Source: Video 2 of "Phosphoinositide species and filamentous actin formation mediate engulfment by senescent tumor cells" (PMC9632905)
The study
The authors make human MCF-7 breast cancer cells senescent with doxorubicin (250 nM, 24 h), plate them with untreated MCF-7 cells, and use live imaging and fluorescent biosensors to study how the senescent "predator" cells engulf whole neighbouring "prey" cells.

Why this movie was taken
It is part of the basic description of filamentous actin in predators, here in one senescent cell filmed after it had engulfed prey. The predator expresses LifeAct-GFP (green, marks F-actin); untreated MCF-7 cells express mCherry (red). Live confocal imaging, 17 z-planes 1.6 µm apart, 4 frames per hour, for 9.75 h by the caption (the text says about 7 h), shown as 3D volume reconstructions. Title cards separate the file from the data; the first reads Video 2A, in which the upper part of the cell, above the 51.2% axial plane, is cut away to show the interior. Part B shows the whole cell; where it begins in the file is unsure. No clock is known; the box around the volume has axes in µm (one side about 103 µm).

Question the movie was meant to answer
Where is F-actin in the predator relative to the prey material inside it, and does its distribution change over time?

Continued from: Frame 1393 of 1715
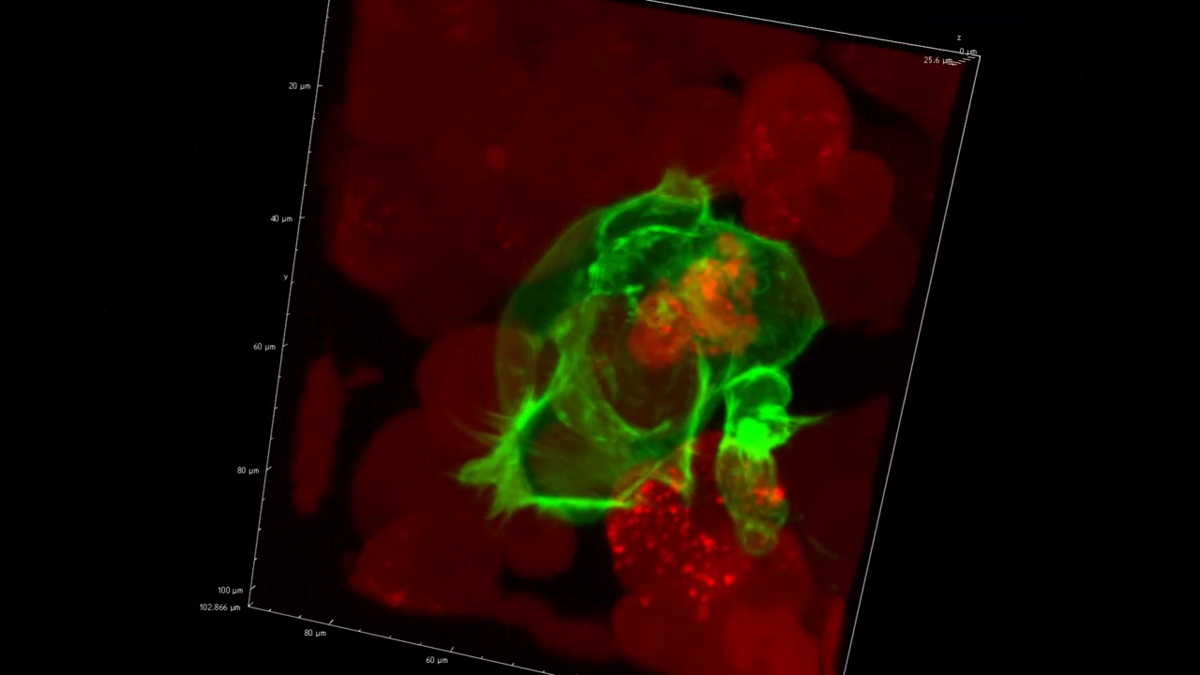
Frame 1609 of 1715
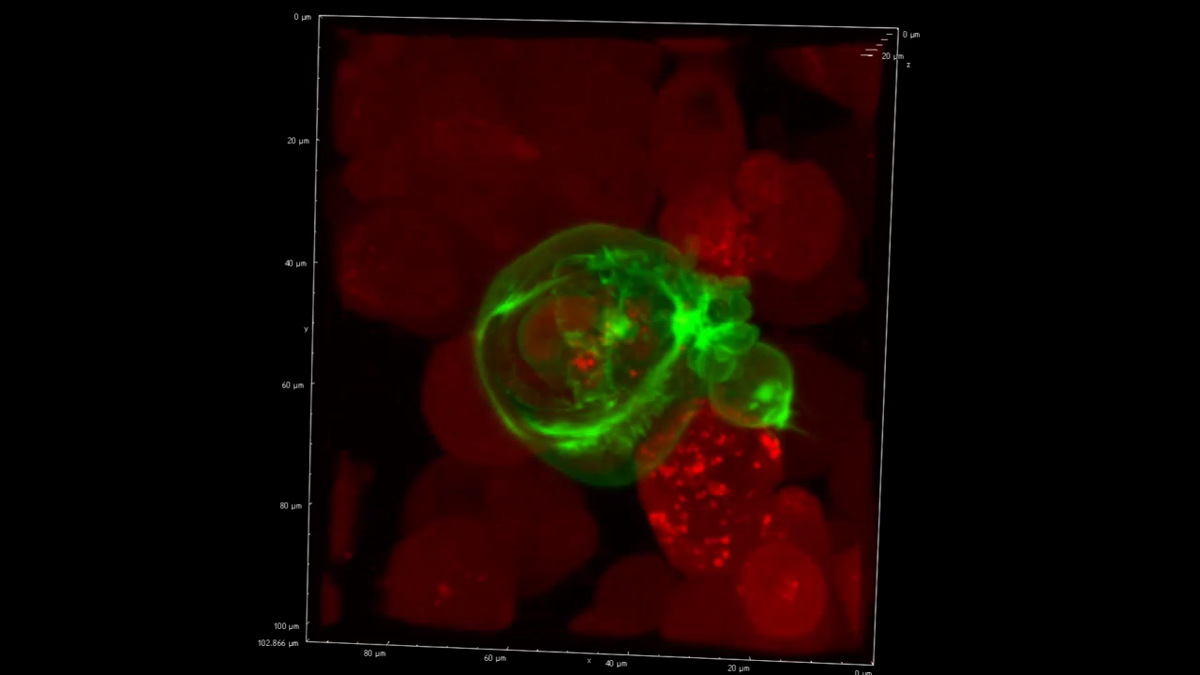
The predator lets go and rounds up, and its prey break apart almost together with that contraction. Of the roughly 1.5 h covered, it stays spread for the first half, with its spiked lower corner pulling and the prey only changing shape. Then the lobe and corner withdraw, LifeAct-GFP forms curved bundles around a domed body about 40 µm wide, and an actin-dense site on one side throws out blebs, as expected when actomyosin pressure rises while adhesion falls. In other cells, partial loss of adhesion triggers actomyosin-dependent rounding [PMC10165398].

As the cell rounds, the two masses align into one pear-shaped body with actin-bright spots. One 15-minute step later the bright mCherry area inside has fallen from about 95 to 12 µm², and then only scattered specks remain. The neighbours do not dim in that step, so this is not bleaching. Because this is the whole-cell view, it supports real breakdown over lifting above the cut, though so tall a cell might exceed the 25.6 µm stack. F-actin foci persist among the remnants.

The small LifeAct-positive cell pulls in its rear, trails a thin fibre and rounds into a sphere about 14 µm wide without visible mCherry inside, clearly separate, before touching the predator's blebs. The knobbly piece in part A therefore probably began as the predator's own blebs.

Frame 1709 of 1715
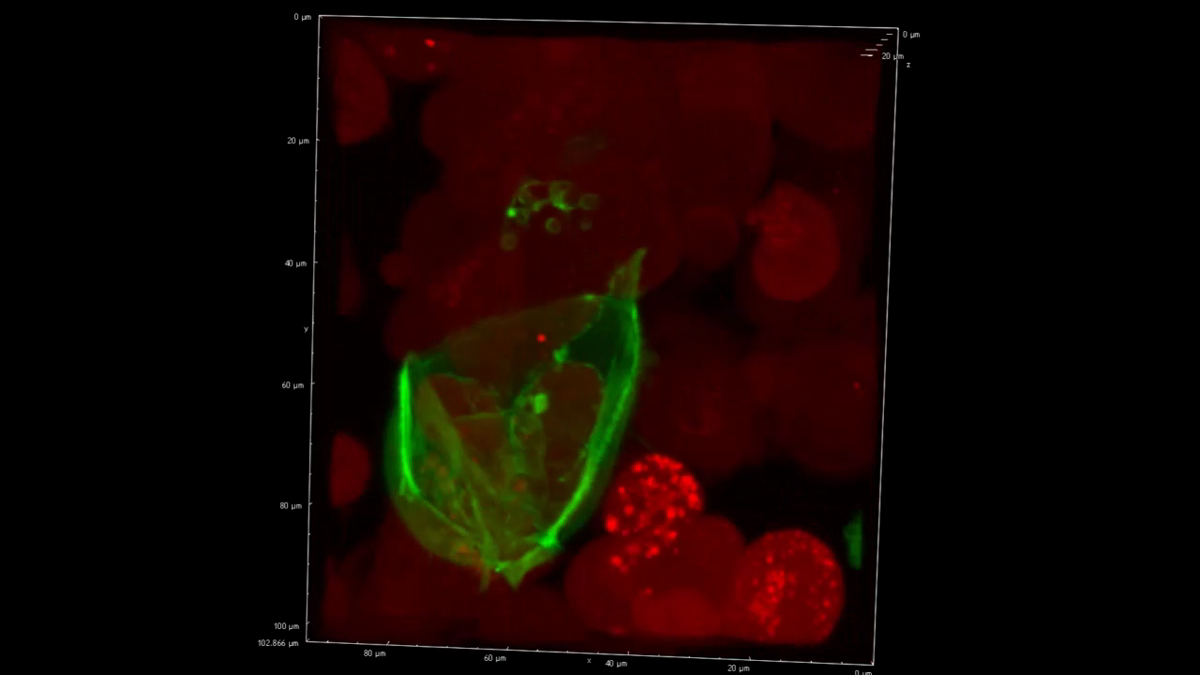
Over about 4.25 h the predator finishes with its prey and re-anchors. LifeAct-GFP moves from curved bundles around a domed body into two thick, taut arcs along its flanks, joined at spiky corners, with straight fibres across the lower body. The cell elongates, to about 52 by 37 µm, with little change in projected area, so this is renewed adhesion under actomyosin tension rather than clear spreading. Inside, a rounded LifeAct-positive compartment about 20 µm wide appears and shrinks, and scattered mCherry dwindles to one clear speck; neighbours dim too, so bleaching may hide the last specks. F-actin becomes mainly peripheral, but a central focus and thin folds persist among the smooth compartments.

Early on, a large thin-walled lobe joins one actin-dense pole for a single time point, probably a bleb, leaving a short finger and then filopodia. The blebbing site opposite grows a tail, shortens to a knobbly piece joined to the predator, then breaks free and is gone one step later. A second process thins, beads and breaks, leaving LifeAct-positive rings over a neighbour, probably shed membrane fragments.

The small LifeAct-positive cell stays a sphere, drifts off and vanishes in the same step as the freed piece, unengulfed; the body at the field's edge may be another cell. The speckled neighbour shrinks and rounds, perhaps under stress, but remains outside.

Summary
A senescent predator breaks down prey that it engulfed before filming. Its F-actin serves both the cell surface and the membranes around that prey. The file holds 39 time points, 9.5 h from first to last: part A runs from the start, and part B joins about 45 minutes in, rewinds once and continues to the end. In the first hour (frames 297, 881), LifeAct-GFP marks the cortex and borders one large vacuole holding two mCherry masses, while the lobe loses its corners. The predator then withdraws its arm and strengthens actin bundles at the opposite pole, while the vacuole rim folds into arcs and the prey turn granular (frames 297–521 and 885–1393).

Near the middle of the recording, at about 4 to 5 h, the predator rounds up and blebs, probably through actomyosin contraction with weaker adhesion. The prey break up at nearly the same time, mostly within one 15-minute step (frames 493–508 and 1555–1585). Over the remaining 4 h or more the predator re-anchors between taut peripheral bundles, sheds LifeAct-positive pieces, and keeps one clear mCherry speck (frame 1709). Fresh engulfment is never seen; prey that reappear intact mark a replay.

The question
This movie answers the question partly. F-actin is at the predator's cortex and also borders the prey vacuole, often with space between rim and prey rather than a tight coat (frames 297, 881, 1101). Its distribution does change: the rim folds into arcs and nested rims, briefly curves around single masses (frames 403, 1177), outlines a rounded compartment after the prey break up (frames 628–658, 1639), then becomes foci and folds among remnants (frames 745–793), while peripheral bundles dominate at the end (frame 1709).

It cannot show how actin acted during uptake, whether actin drives breakdown, or how often brief coats form. One cell, 15-minute sampling and 1.6 µm planes limit it, as do overlap in depth, possible focus drift and the absence of a vacuole-membrane marker.

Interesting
First, the prey fragment as the predator rounds up. Rounding is under way one time point before bright mCherry falls from about 95 to 12 µm² (frames 1555–1585). Contraction may help break softened prey, the prey may simply burst, or both may coincide. The timing is clear, the cause is not. Blocking myosin II after engulfment, with a lysosomal marker and several cells followed, would test it.

Second, a thinning process breaks and leaves LifeAct-positive rings over a neighbour (frame 1709). They resemble migrasomes, vesicles that other migrating cells form on retraction fibres [PMC9950420], and might pass predator material to neighbours. I am confident they are left behind, but not what they are. Tetraspanin-4 labelling, electron microscopy and tracking of uptake would help.

Third, two smooth, LifeAct-poor compartments outlast the prey and stay visible in the mCherry channel, one becoming as bright as the neighbours (frames 745, 778). They could be a lobed or double nucleus, or vacuoles, which in such cells persist for hours after the prey is gone [PMC10669708]. Retained doxorubicin is a weaker explanation, because another LifeAct predator of this study (S1 Video) shows almost no signal in that channel over its LifeAct-poor, probably nuclear, zone. I cannot decide. A far-red DNA dye, a lamin marker and a doxorubicin-treated predator cultured without mCherry prey would.

